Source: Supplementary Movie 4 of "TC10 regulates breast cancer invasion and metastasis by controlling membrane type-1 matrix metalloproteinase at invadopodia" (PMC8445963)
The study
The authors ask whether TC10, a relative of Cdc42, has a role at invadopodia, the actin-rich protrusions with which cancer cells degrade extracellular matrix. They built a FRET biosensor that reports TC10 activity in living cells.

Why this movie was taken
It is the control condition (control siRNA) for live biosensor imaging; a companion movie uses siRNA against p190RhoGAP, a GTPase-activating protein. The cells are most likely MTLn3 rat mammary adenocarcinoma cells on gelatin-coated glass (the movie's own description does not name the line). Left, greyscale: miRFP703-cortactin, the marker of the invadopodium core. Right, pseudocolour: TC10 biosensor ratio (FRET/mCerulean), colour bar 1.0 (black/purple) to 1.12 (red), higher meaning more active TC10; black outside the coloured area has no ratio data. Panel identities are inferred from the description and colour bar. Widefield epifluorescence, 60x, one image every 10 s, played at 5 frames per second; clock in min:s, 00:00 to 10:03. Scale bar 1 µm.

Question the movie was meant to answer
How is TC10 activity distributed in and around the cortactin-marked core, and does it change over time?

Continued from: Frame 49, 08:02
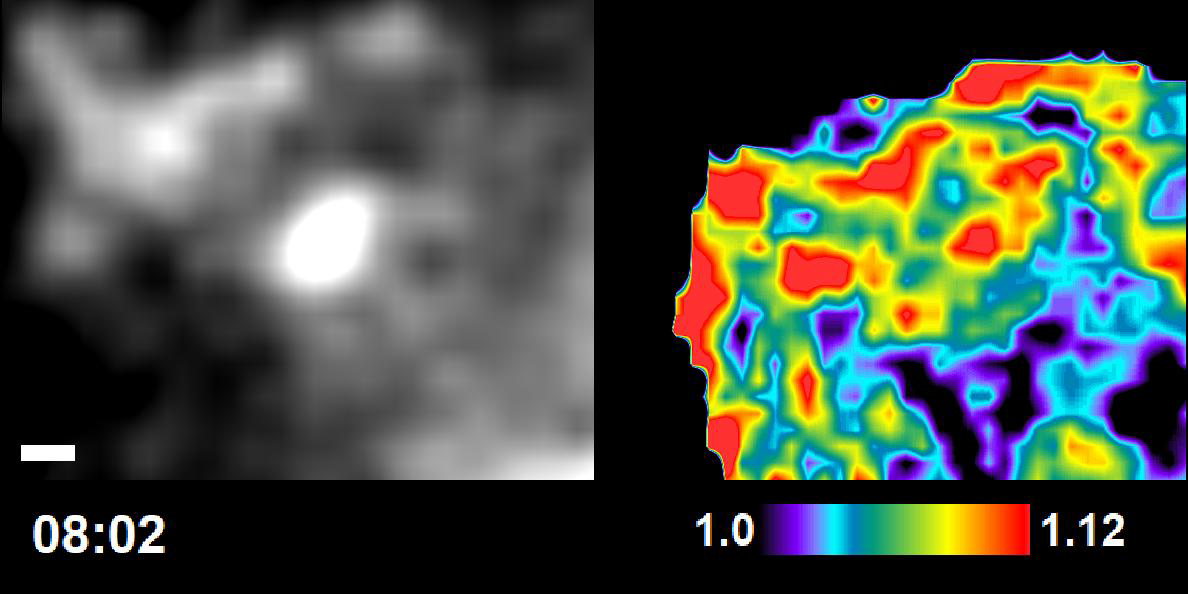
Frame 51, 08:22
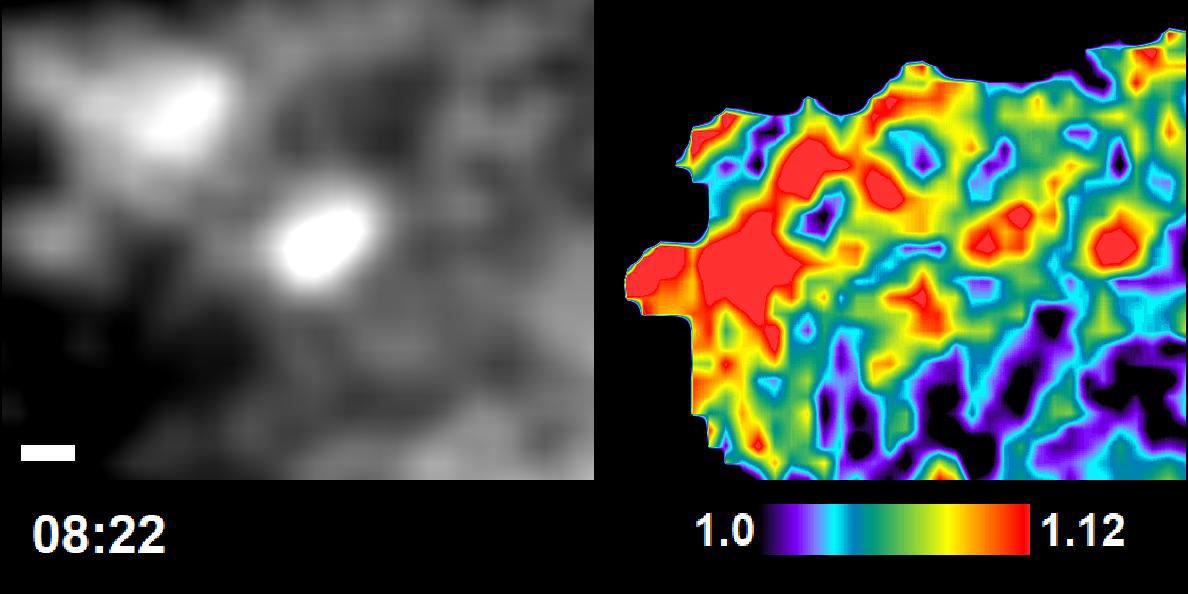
The cell condenses its marginal cortactin network into a second large focus while the invadopodium core persists. The node splits into two spots along a ridge at 08:12, and by 08:22 these have given way to one mass nearly as bright as the core, about 3.5 µm away. Branched actin is probably converging there, but the earlier foci lasted no longer than about a minute, so a ruffle remains likelier than a precursor.

TC10 stays active in a changing band between the core and the marginal cortactin. By 08:22 this band adjoins a large high patch reaching the lateral edge, over cortactin-poor cytoplasm, again separating TC10 activity from cortactin abundance. The measured edge juts outward there, so protrusion and ratio error are hard to separate. At the core, a low patch overlaps the marginward side at 08:12; by 08:22 the core is middling with a thin low streak, and raised patches surround it on several sides. The inward flank stays moderately raised in both images, consistent with continued GTP loading beside the scaffold, though the high band nearer the margin is stronger.

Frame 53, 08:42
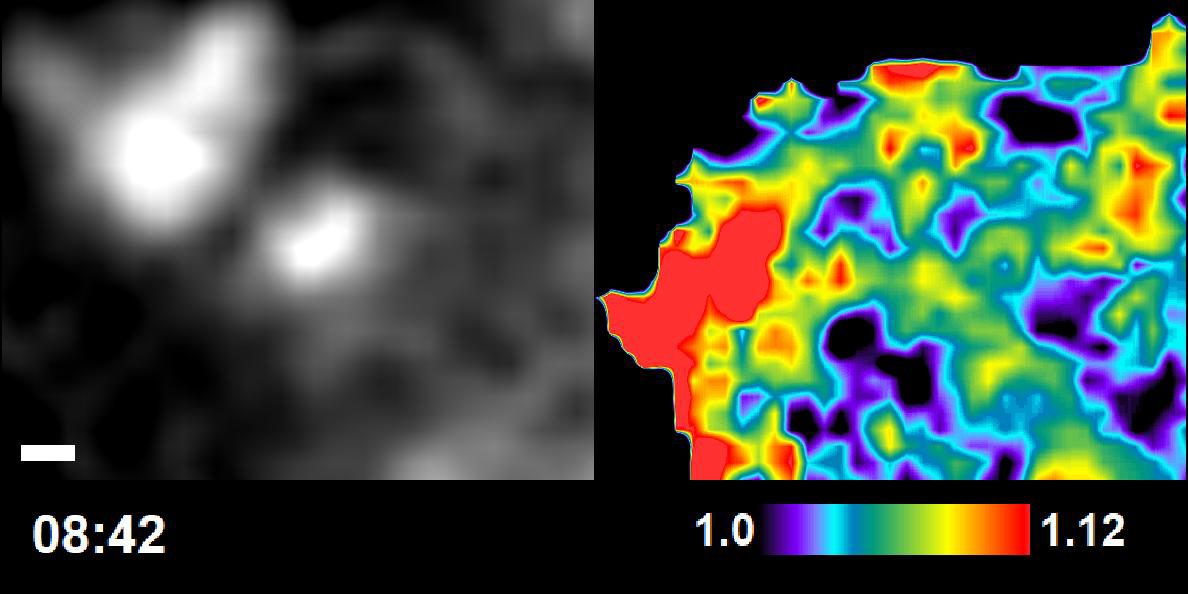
The cell keeps drawing marginal cortactin into the second focus, which has survived 20 s, grown, and now looks larger than the original core. It stays about 3.3 to 3.5 µm from the core, and by 08:42 two cortactin arms fan outward from it in a V. Branched actin is probably converging where ruffles or folds meet; the arms fit that better than a compact precursor, though longer survival would reopen the question. The original core persists. It looks smaller and dimmer, but so does the rest of the cell, because each image is scaled to its brightest cortactin, so this is not evidence of scaffold loss.

TC10 activity falls on the core's inward side: a low patch replaces the raised one there at 08:32, and by 08:42 the core is middling between two low patches, with the inner low zone about 2 µm away. The inward activation is thus interrupted again. Meanwhile, high activity shrinks at 08:32, then expands to the lateral edge beside, not over, the second focus, where cortactin is weak and the shifting measured edge makes ratios less reliable.

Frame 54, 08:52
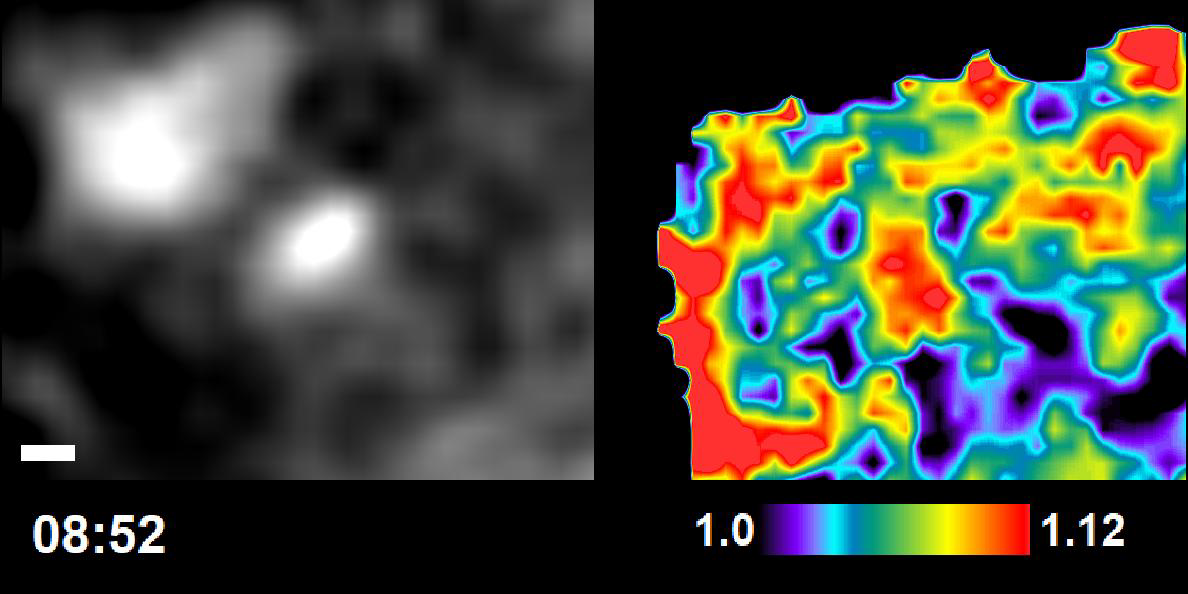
TC10 activity rises again at the invadopodium within 10 s. A high patch now covers much of the cortactin core and extends about 1-2 µm to its inward side, where the ratio had been middling; averaged over the core, the ratio goes from about 1.05 to 1.08. The core itself stays compact and elongated, so this would fit new GTP loading around a stable scaffold rather than rebuilding of it. Jumps this large are not special to the core, however: about one in seven frame-to-frame changes at other places in the cell matches or exceeds it. The two low patches flanking the core persist but shrink, and the inner low zone remains just beyond the new patch. Ratios also rise along parts of the margin.

The second focus has lasted 30 s since it condensed. It loses one arm of its V while the other fades, leaving a broader mass about 3.7 µm from the core, probably a ruffle consolidating. A raised patch now overlaps its flank, whereas activity was beside it before. The large lateral patch contracts to a rim as the measured edge pulls back, suggesting that protrusion or edge error contributed to it.

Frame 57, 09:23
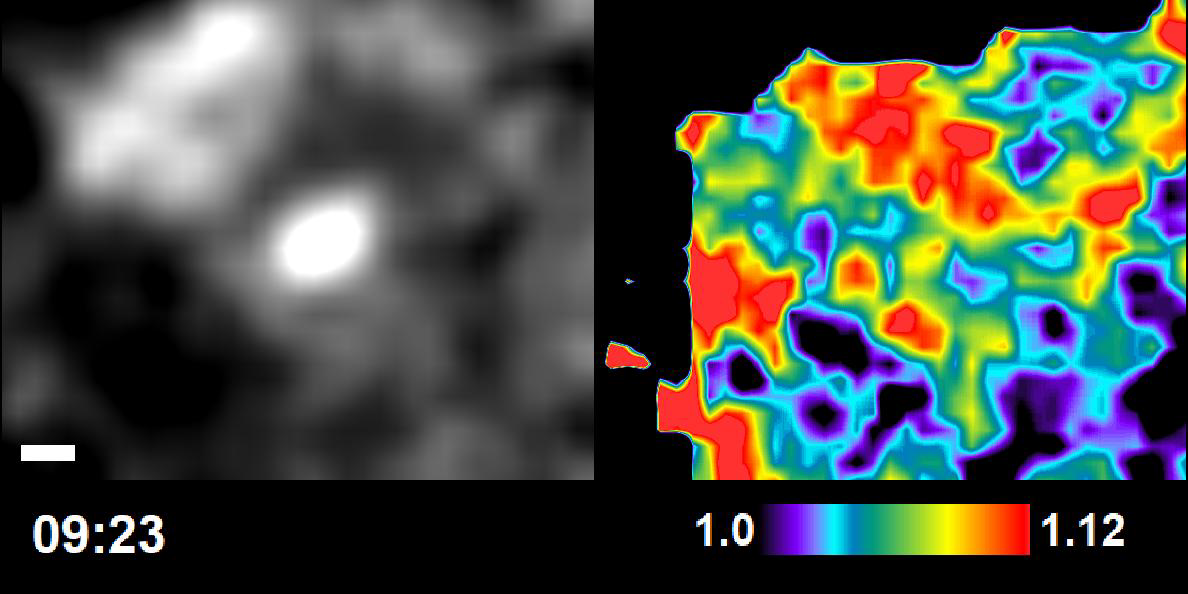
The cell rearranges its second cortactin focus while the invadopodium core persists. The focus turns mottled by 09:02, splits into spots by 09:13, and by 09:23 is a loose arc around a weaker centre, stretched along the margin. The cortactin is redistributed, not lost: the bright area is about as large as before, and its brightest spots still rival the core. A cluster that changes shape this freely fits branched actin reorganising in a ruffle better than one compact precursor, but it has now persisted in some form for over a minute. The core looks bright again as the marginal cortactin spreads out, as display scaling would produce. A short cortactin tail beside it at 09:13 is gone 10 s later.

TC10 activity over the core does not drop at once: it stays moderately raised at 09:02 and 09:13, as smaller patches, and eases toward middling by 09:23. The inner flank behaves differently, low at 09:02, then raised again with two small patches by 09:23, one at a flank and one about 1.5 µm inward. The inner low zone expands, then partly recedes. A large high patch now lies mostly over cortactin-poor cytoplasm marginward of the core, so TC10 activation is not confined to cortactin-rich structures.

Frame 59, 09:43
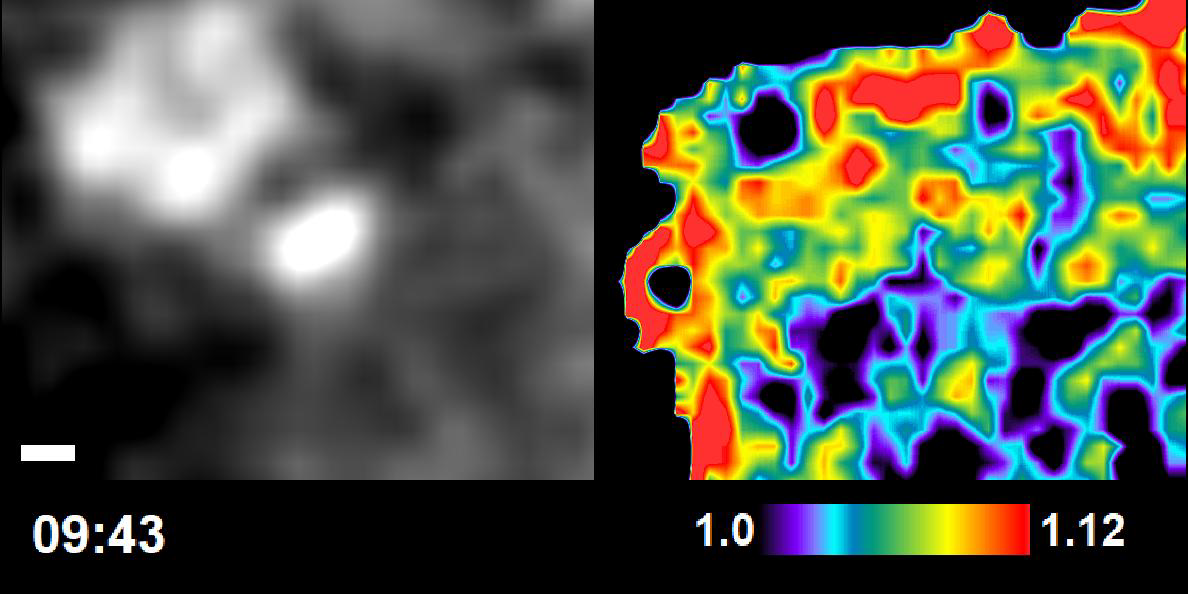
The cell lets TC10 activity fall on the inner side of the invadopodium while the core stays intact, only more elongated. Both small raised patches beside the core are gone by 09:33, and by 09:43 the inner low zone has advanced to within about 1 µm, sending a narrow low wedge onto the core. Activity marginward stays middling to raised, so the core now sits at a boundary. This interrupts the recurring inward activation again, and fits net GTP hydrolysis there, perhaps GAP-driven, though low-signal ratio noise could enlarge the zone.

Marginal cortactin is not simply dispersing: it gathers into one bright spot at 09:33, then forms two spots in a ring-like mass, the nearer about 2.8 µm from the core. Branched actin is probably still rearranging in a ruffle. A low TC10 patch overlaps the bright spot at 09:33 but the weaker centre at 09:43, while the nearer spot has moderately raised activity, so cortactin and TC10 activity remain uncoupled.

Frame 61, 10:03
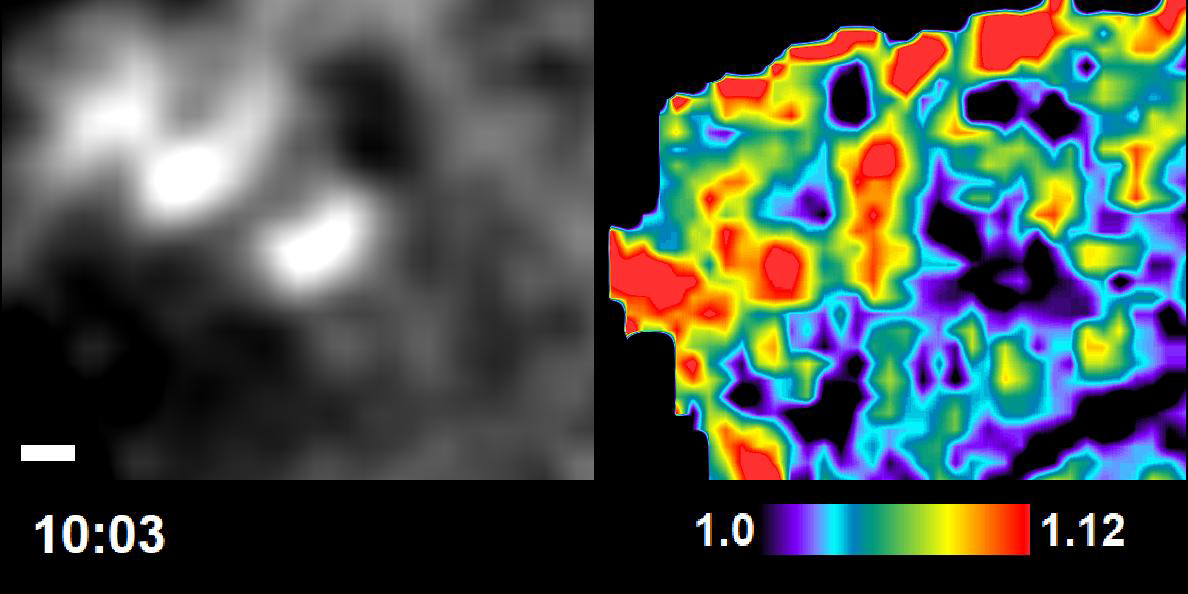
The cell briefly extends low TC10 activity across the invadopodium, then reverses it on one side within about 10 s, while the cortactin core stays assembled. At 09:52 low activity covers much of the core and its inward side. By 10:03 a raised band reaches the core's marginward edge, but low activity spreads from its opposite end, and the zone farther inward breaks into patches. Local GTP loading beside hydrolysis would fit, although comparable ratio swings occur elsewhere.

Marginal cortactin condenses further into the nearer spot, now a bright focus about 2.8 µm from the core and still linked to an arc of ruffle-like signal. This cluster has persisted in changing forms since 08:02, longer than its predecessors. The ratio there is only middling, so cortactin and TC10 remain uncoupled; the recording ends before its fate is clear.

Across these 10 minutes the core outlasts repeated TC10 fluctuations, without a clear rhythm. The slower change is clearer: the cell's interior and the core's inward flank lose TC10 activity while the margin keeps it, and as the measured area spreads, the core ends up about twice as far from the edge as at the start. Whether p190RhoGAP shapes this needs the knockdown companion.

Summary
An invadopodium pairs a branched-actin core, marked here by cortactin, with surrounding membrane where TC10 could cycle between GTP-bound and GDP-bound states. The core was already assembled at 00:00 and lasted to 10:03, alternating between round and elongated and briefly extending a side arm (07:02-07:42). Cortactin at the nearby margin was less stable. It condensed into foci at 03:11-04:11 (with a gap at 03:31) and around 06:42 that then vanished, and from 08:02 formed a cluster that kept changing shape but was still condensing at 10:03. Ruffles are likelier than precursors, but the last cluster is unresolved. TC10 activity followed neither pattern. Over the core it started middling, stayed raised for most of 01:20-03:01 (ratio about 1.08-1.10), then flickered, ending low to middling. Meanwhile the measured area spread outward, activity stayed near 1.07 along the margin, and the interior declined, so a shallow margin-to-interior difference nearly tripled, from about 0.02 to 0.05. The core's inward flank fell from about 1.09 to 1.05, while its marginward flank hardly changed.

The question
In this cell TC10 activity is not concentrated at the cortactin core. The core lies in a moderately active band near the margin and, compared with places equally far from the edge, is at most slightly raised. Activity does change: a sustained rise early on, cell-wide dips at 06:52 and 07:22, and a slow loss on the inward side. The 10-30 s patches cannot be read with confidence as local GTPase cycling, because they barely resemble each other from one image to the next and swing as much elsewhere as at the core. The early inward bias disappears later, and I see no clear rhythm. In the p190RhoGAP-siRNA companion, by contrast, the highest ratio sits on the core in a compact peak, rising from about 1.55 to 1.75 between 05:02 and 10:03 while the surroundings stay near 1.27. That fits p190RhoGAP normally holding TC10 down at the core, as it stimulates TC10's GTPase in other cells [PMC3817099], but it is one cell per condition on different display scales.

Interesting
1. Marginal cortactin repeatedly condenses about 2-4 µm from the core, mostly in one sector, without yielding a clear second invadopodium. The site may be a ruffling hotspot, or precursors may fail there for lack of stabilising factors. I am confident of the recurrence, not its cause. TIRF imaging of cortactin with Tks5 over fluorescent gelatin would separate these.

2. The interior loses TC10 activity while the margin keeps it, and the core passes from the margin toward the boundary as the cell appears to spread. The cell may be polarising TC10 activation toward protruding membrane. I am confident of the ratio trend, less of its meaning: noise and background subtraction can create false ratio gradients in thin cell edges [PMC8418531], and bleaching could enlarge them. A GTPase-dead biosensor imaged identically would test it.

3. A low-TC10 patch returns to the same core flank at 06:42-07:12 and 07:42-07:52. It could mark local GAP action, since p190RhoGAP is found at invadosomes in other cells [PMC9840978]. Confidence is low, because several other places stay low for as long. Imaging tagged p190RhoGAP with the biosensor would test it.

